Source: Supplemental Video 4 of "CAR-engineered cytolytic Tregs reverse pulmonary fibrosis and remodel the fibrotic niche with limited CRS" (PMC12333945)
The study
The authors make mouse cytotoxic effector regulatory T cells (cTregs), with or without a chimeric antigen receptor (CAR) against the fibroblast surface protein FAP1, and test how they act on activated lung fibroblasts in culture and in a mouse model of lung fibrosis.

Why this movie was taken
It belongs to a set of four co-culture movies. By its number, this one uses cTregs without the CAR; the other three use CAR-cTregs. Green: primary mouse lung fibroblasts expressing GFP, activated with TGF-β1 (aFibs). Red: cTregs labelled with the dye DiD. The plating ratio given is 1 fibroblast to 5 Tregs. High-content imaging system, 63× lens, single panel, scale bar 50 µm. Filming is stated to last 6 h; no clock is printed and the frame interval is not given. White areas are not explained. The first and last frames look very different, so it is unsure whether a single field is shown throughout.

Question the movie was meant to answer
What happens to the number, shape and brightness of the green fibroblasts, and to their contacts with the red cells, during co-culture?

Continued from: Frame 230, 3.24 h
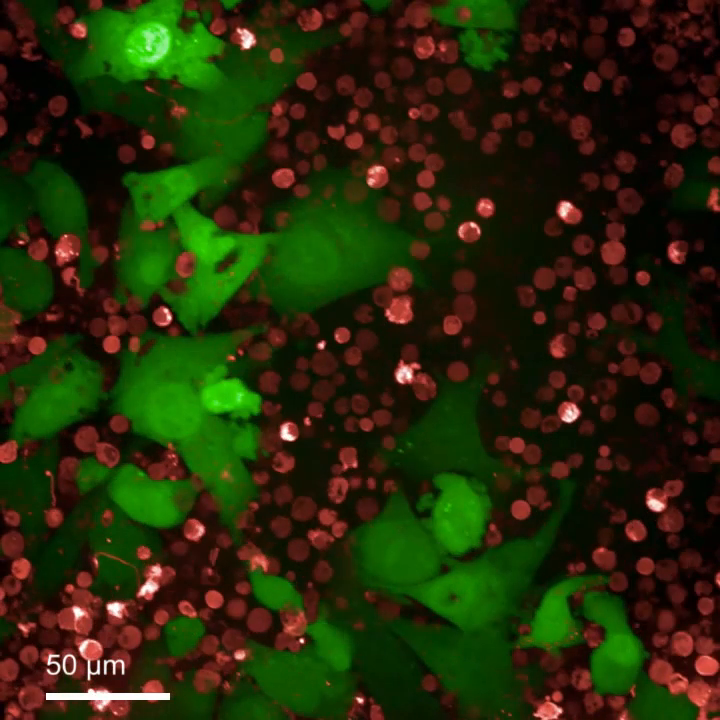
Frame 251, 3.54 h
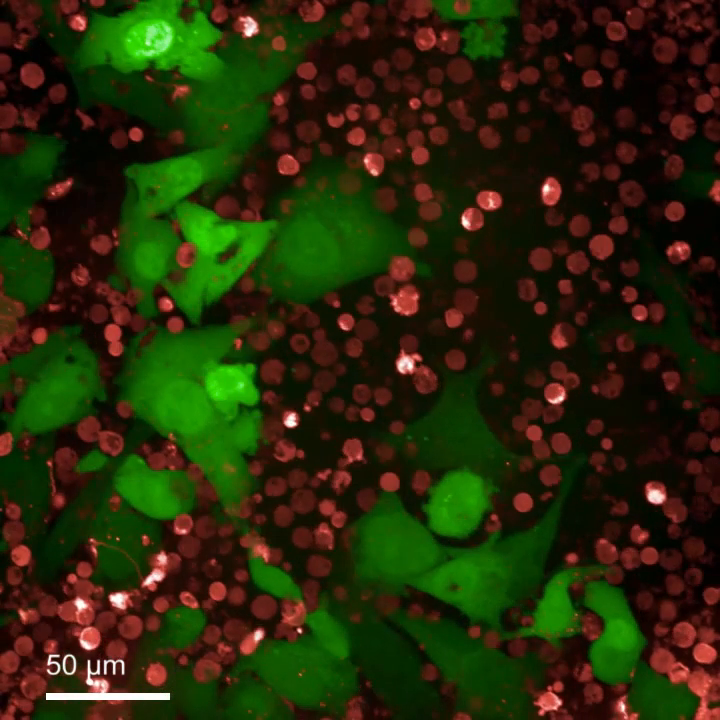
The long-blebbing fibroblast is still alternating between protrusion and recovery. By the second visible jump it has sent out a smooth, straight finger roughly 20 µm long; at the third the finger is gone and the body is compact and lobed again. Pressure-driven outgrowth followed by cortical contraction fits, and the bright GFP argues against membrane rupture. The right-hand rounded fibroblast also clears its ragged blebs, becoming round with a finely fuzzy rim. That second recovery weakens my suggestion that its blebbing favoured apoptosis, though it has not respread.

At the left edge, the arc-shaped fibroblast appears to have withdrawn its lower tail, passed through a small, spiky form and respread as a broader, angular cell. This looks like retraction and re-adhesion, if it is the same cell.

A DiD-bright, irregular cTreg cluster appears in the gap at one jump and is gone at the next, through crawling or floating. Another cTreg stays lodged against the lobed fibroblast beside the central cell, which remains GFP-filled: sustained contact without visible killing.

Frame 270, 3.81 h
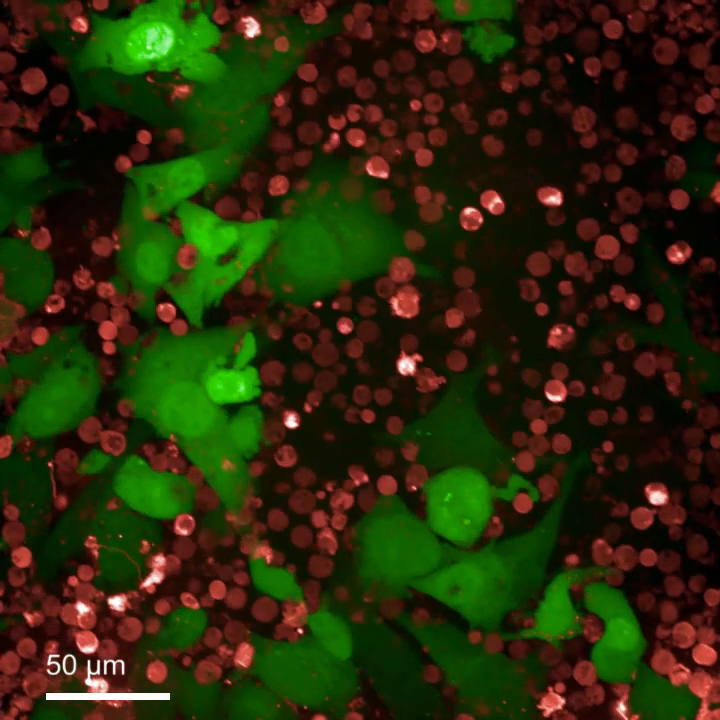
The right-hand rounded fibroblast has changed its protrusions again. In the interval's one visible jump, its fuzzy rim clears to a smooth outline about a quarter larger in projected area, and it sends out a thin, curled, GFP-filled process about 20 µm long. The process bends around a round cTreg that was already there and barely moved, so the fibroblast probably reached the T cell rather than being pulled by it. A long bleb or membrane tether fits better than a spreading lamella. The cell covered at least as much area as a smooth oval near 2.8 h, so regaining it suggests relaxation of the contracted cortex rather than swelling before lysis, and its GFP is retained.

The long-blebbing fibroblast extends another club-shaped finger upward, continuing its cycles while GFP-bright. At the left edge, the angular fibroblast narrows and draws out a thin process toward its neighbours; the elongated cTreg beside it has left, so cause is unclear.

In the gap, a dim cTreg turns from round to ragged, either starting to crawl or dying. The central fibroblast and its neighbour with the lodged cTreg remain intact.

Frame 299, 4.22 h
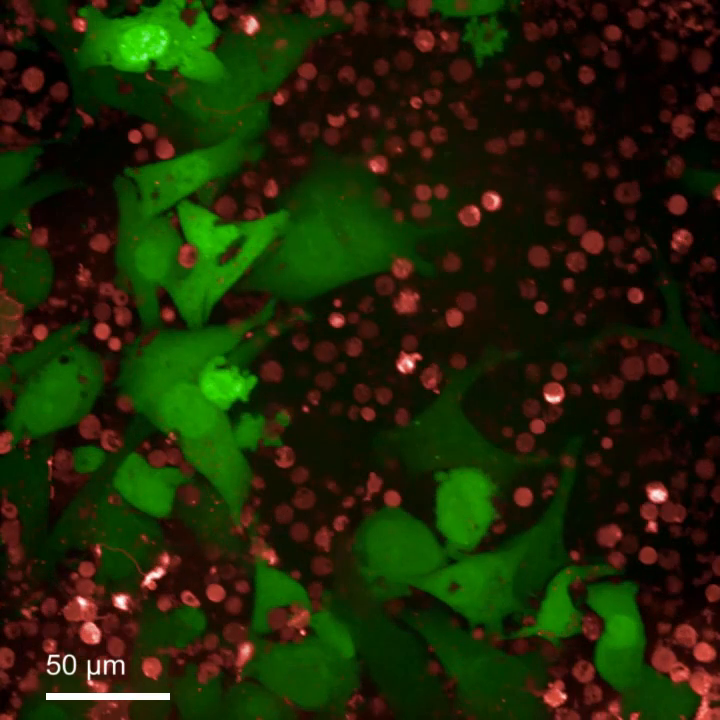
The right-hand rounded fibroblast has reeled its curled process back in. The process shortens to a blunt arm, then a stub, and finally is gone, leaving a narrower body with a bumpy, blebbed rim. The cTreg it had curled around stays in place, so the link was not a firm grip, and the fibroblast keeps its GFP.

The long-blebbing fibroblast draws its finger into a cluster of lobes, then a compact, finely blebbed body, again GFP-bright. Below it, a lobed GFP-filled mass beside the broad neighbour reaches around a round cTreg that already lay there: a rim appears beneath the T cell, then lobes on its far side. A fibroblast edge folding around the cTreg fits better than shed blebs, and it is the second such embrace in this field.

Near the bottom, a spindle-shaped fibroblast spreads into a triangular sheet while DiD-bright cTregs sit in a notch at its lower edge, so contact there has not stopped adhesion.

Thin processes of the dim fibroblasts emerge as many cTregs appear smaller, suggesting focus moved toward the dish; neither outgrowth nor cTreg loss should be inferred. A ragged cTreg in the gap flattens, then disappears.

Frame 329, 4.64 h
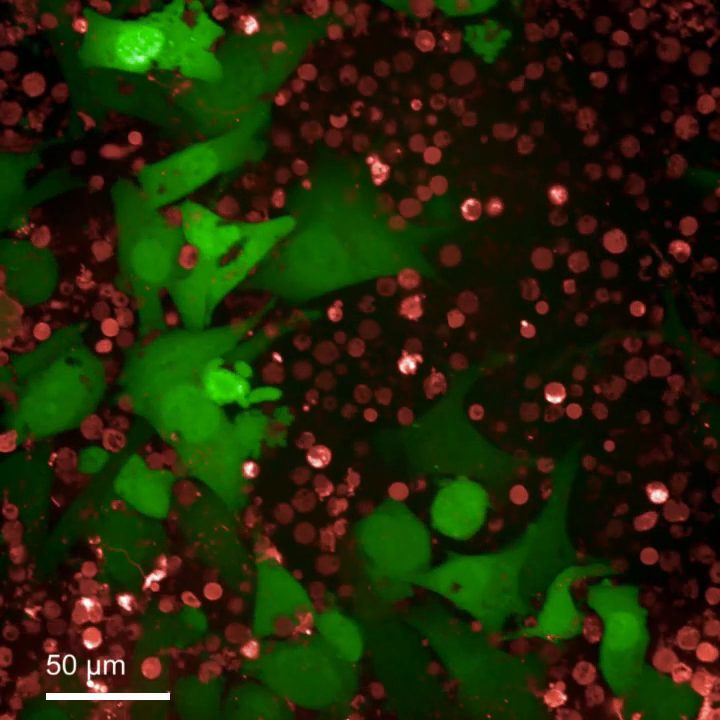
The right-hand rounded fibroblast has completed another cycle of blebbing and recovery. Its oval body rounds as discrete blebs push from the upper side, a finer ragged rim follows, and then it becomes a smooth sphere. Cortical actomyosin pulling the blebs back in would fit. It keeps its GFP but ends with about 30% less projected area, arguing against swelling or rupture, though its persistent rounding still suggests stress. No adjacent cTreg forms a clear synapse.

The long-blebbing fibroblast sends out a new finger, about 14 µm long, at the last visible jump, plus a small upper knob. Below it, the lobed GFP-filled edge now surrounds most of its round cTreg, whose DiD shows through the middle. Such an embrace could be adhesion, early engulfment or simple overlap; the fibroblast stays GFP-filled.

The triangular fibroblast near the bottom fills in its notch as the cTregs there shift or leave, again showing spreading despite contact. One cTreg stays lodged beside the central fibroblast, and both GFP-filled neighbours remain intact.

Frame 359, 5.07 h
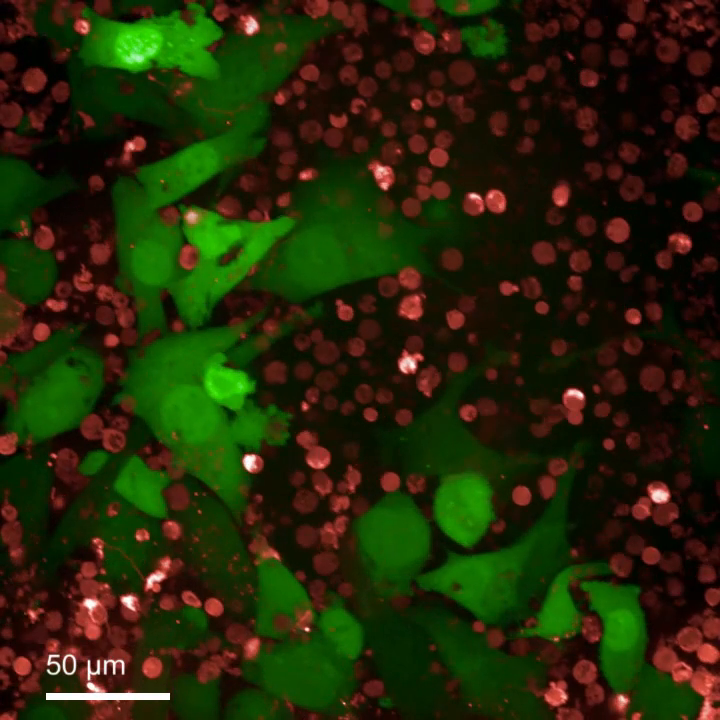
The right-hand rounded fibroblast may be re-adhering. Its sphere gains shallow corners, then lengthens by about a fifth into a smooth ovoid with an angular lower edge. Renewed anchorage would pull out such corners, although similar ones were lost earlier, so this could be transient. No cTreg is clearly locked on, and retained GFP argues against lysis.

The long-blebbing fibroblast draws in its finger and upper knob, passing through a wedge-like form to become a compact, still GFP-bright body with small blebs. Its cortex is evidently still contracting.

Beside the upper-left group, a DiD-bright cTreg appears curved, straightens into a rod, then looks compact, as crawling would produce. Another is now at the top of the lobed fibroblast beside the central cell, which already holds a lodged cTreg; that fibroblast remains GFP-filled, so no killing follows yet.

In the gap, a cTreg's DiD-rich cap ends on the opposite side after an 8 µm shift. It may have rolled or repolarised; no fibroblast target is engaged.

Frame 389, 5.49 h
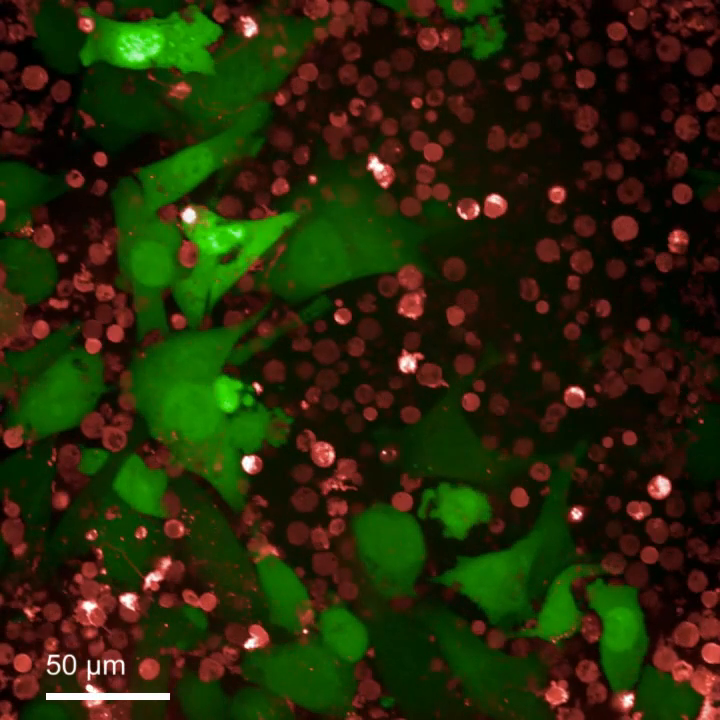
The long-blebbing fibroblast may be moving from reversible blebbing toward fragmentation. Its body stays compact through two visible jumps, then at the third shrinks to a smaller GFP-bright remnant with a cluster of round beads on one side, about a third less area than at the start of the interval. Apoptotic budding would fit, but earlier protrusions were drawn back in, so this is not yet proof of death. A DiD-bright speck lies against the beads, without a clear synapse.

The right-hand rounded fibroblast's re-adhesion was indeed transient: its ovoid contracts to little more than half its area, breaks into ragged blebs, and then extends a curled, GFP-filled process. It keeps its GFP, so there is still no sign of lysis.

Beside the central cell, the brightest part of the lobed fibroblast gains about a quarter in GFP signal as the cTreg at its top appears rounder and DiD-brighter. cTregs elsewhere sharpen at the same jump, so focus rising into its thick body explains this at least as well as contraction in response to contact; no lysis follows.

In the gap, a roughly 20 µm elongated cTreg appears, then leaves, consistent with fast crawling.

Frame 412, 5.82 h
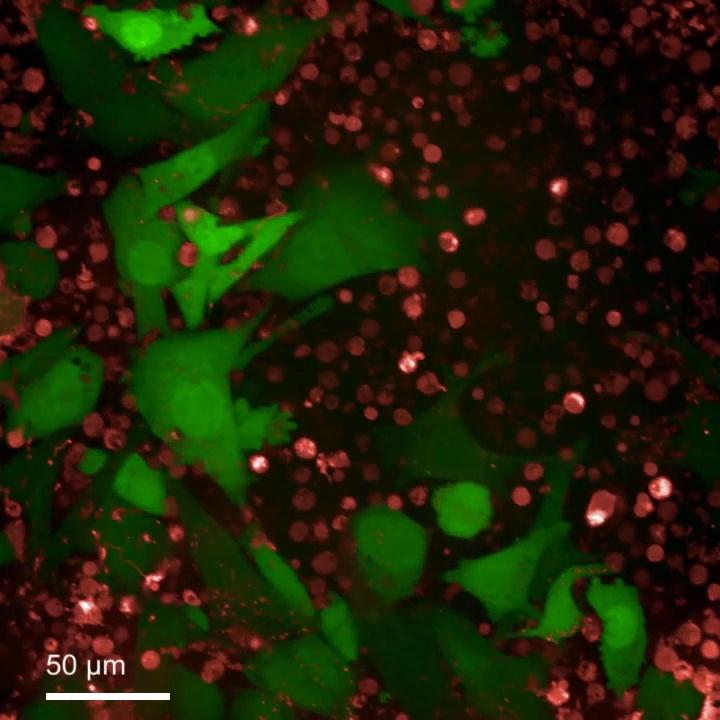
The long-blebbing fibroblast has probably reached its endpoint: its beaded, GFP-bright remnant is gone at the first visible jump and stays absent at the next two. After fragmentation, detachment of a dying cell or rupture with GFP loss would fit, but neither is caught. Focus lies closer to the dish by the end, yet shifts of similar size near 2.5 and 4.1 h left this cell plainly visible, so focus alone is an unlikely explanation. Its broad neighbour keeps its GFP, as does the adjoining lobed edge wrapped around a cTreg, and no synapse on the lost cell preceded its disappearance.

The right-hand rounded fibroblast again recovers its outline: its curled process is gone first, its ragged blebs clear next, and it ends nearly smooth and GFP-filled, though still small and round.

The lobed fibroblast with the lodged cTreg loses its extra brightness and opens a longer gap between its arms. This favours focus over contraction for the earlier brightening, and contact still brings no lysis.

At the left edge, a branched, DiD-bright cTreg becomes a rod, then leaves, as in fast crawling.

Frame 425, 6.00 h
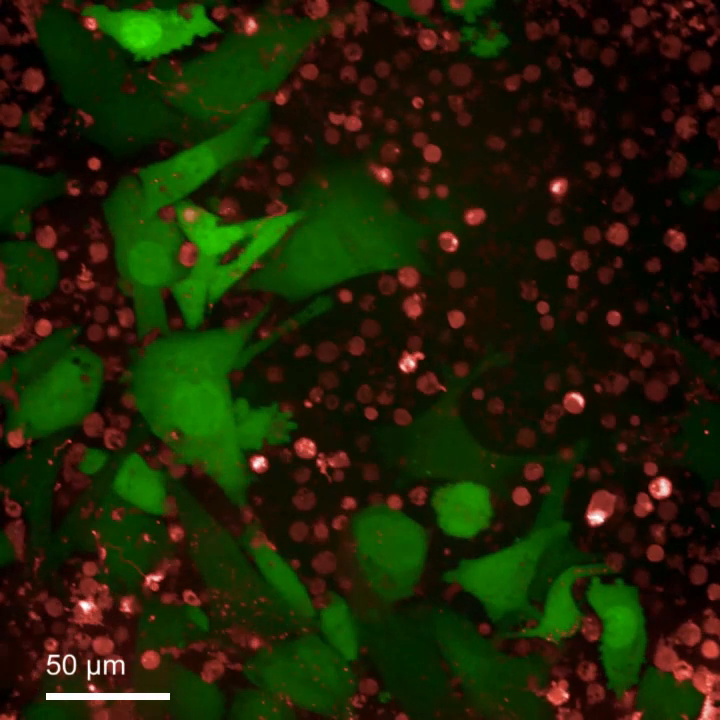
The co-culture shows no visible change over this last interval. Even the crawling cTregs and the blebbing fibroblast stay exactly as they were, so this is most likely the last time point being held, and the stillness says nothing about cells slowing down or settling.

The closing state therefore stands as before. Most fibroblasts remain spread and GFP-filled, including the lobed one with a cTreg lodged against it and the lobed edge wrapped around another. The right-hand rounded fibroblast is intact but small and not respread. Without the CAR, contact here was mostly brief or tolerated, and no synapse leading to lysis was seen. The long-blebbing fibroblast is the one probable loss, absent at all three final time points. The left-edge fibroblast, coated with DiD since about 2.7 h, still holds its GFP, so dye transfer alone need not mean rupture. Without a fibroblast-only comparison, neither cell's fate can be assigned to the cTregs, and slower killing beyond this window remains possible.

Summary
TGF-β1-activated fibroblasts attach by pushing out lamellae, then shape themselves through actomyosin contraction. Cytotoxic T cells kill by delivering perforin and granzymes, in one lasting contact or, in some solid tumour targets, through several sublethal hits from passing T cells [PMC8410835]; cytosolic GFP should drop if a target's membrane ruptures. Here the fibroblasts mainly spread: GFP-covered area rose from about 12% of the field at 0.35 h to 22% at 1.34 h and 30% by 2.8 h, ending near 27%. A few turned contractile. The spindle cell pulled in its left process at 1.15 h, rounded by 2.26 h, then cycled through blebbing and recovery without lysing, though its area fell from roughly 650 to 340 µm² between 2.8 and 6 h. A neighbour of the broad left-hand cell blebbed from about 1 h, shrank to a beaded remnant by 5.49 h and was gone at 5.52 h, a probable death. A left-edge fibroblast became coated with DiD between 2.5 and 2.8 h but kept its GFP. Most cTregs stayed round and nearly in place, while a minority crawled tens of micrometres between time points. Contacts were brief or tolerated, with no convincing synapse followed by lysis.

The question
Partly answered. Visible fibroblasts rose from about ten (0 h) to roughly twice that by 1.42 h, then changed little. The authors' caption says cTregs did not inhibit fibroblast proliferation, but no division was seen, so settling, spreading and focus probably explain the rise. Shape shifted from compact to broad or angular. The saturated cells dimmed early but kept their outlines; saturated cells dim early in the CAR-cTreg movies too, so this is not a CAR effect. Most cells kept their GFP. One probable loss occurred between the time points at 5.49 and 5.52 h; it stayed absent afterwards, and similar focus shifts earlier had not hidden it. cTreg contacts were frequent without visible killing. Persistent landmarks support one field throughout, with stage and focus drift. The arrowed fibroblasts in the three CAR-cTreg movies, described as apoptotic, also take on DiD, so the left-edge cell here shows that this appearance is not unique to the CAR. With one field per movie and no fibroblast-only well, killing rates cannot be compared.

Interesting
1. Fibroblasts fold around cTregs. One cTreg stays lodged against the lobed fibroblast beside the central cell to 6 h, and from about 3.9 h a second is wrapped by a lobed fibroblast edge below the long-blebbing cell. Both hosts survive. They could be adhering without activation, trapped or partly engulfed. The contacts are fairly certain; their nature is not. Confocal stacks, CD107a staining and LFA-1 blockade could separate these.

2. Two fibroblasts bleb repeatedly for hours with GFP retained, but only one disappears. Cortical contractility may let stressed cells recover before a point of no return. The cycling is clear; its cause is unknown. Caspase-3/7 and membrane-integrity dyes, ROCK inhibition and fibroblast-only wells would test this.

3. DiD leaves the cTregs. Besides the coated left-edge fibroblast, a thread about 20 µm long joins DiD-bright bodies over a dim fibroblast from about 1.3 h to the end, and specks on fibroblasts become more noticeable after 4 h, partly through focus. Membrane transfer, debris, free dye or staining of dying cells [the related DiI does both; PMC10353338] could explain this. The coating is certain, its cause is not. A genetically encoded membrane marker, z-stacks, a viability dye and a free-dye control would help.

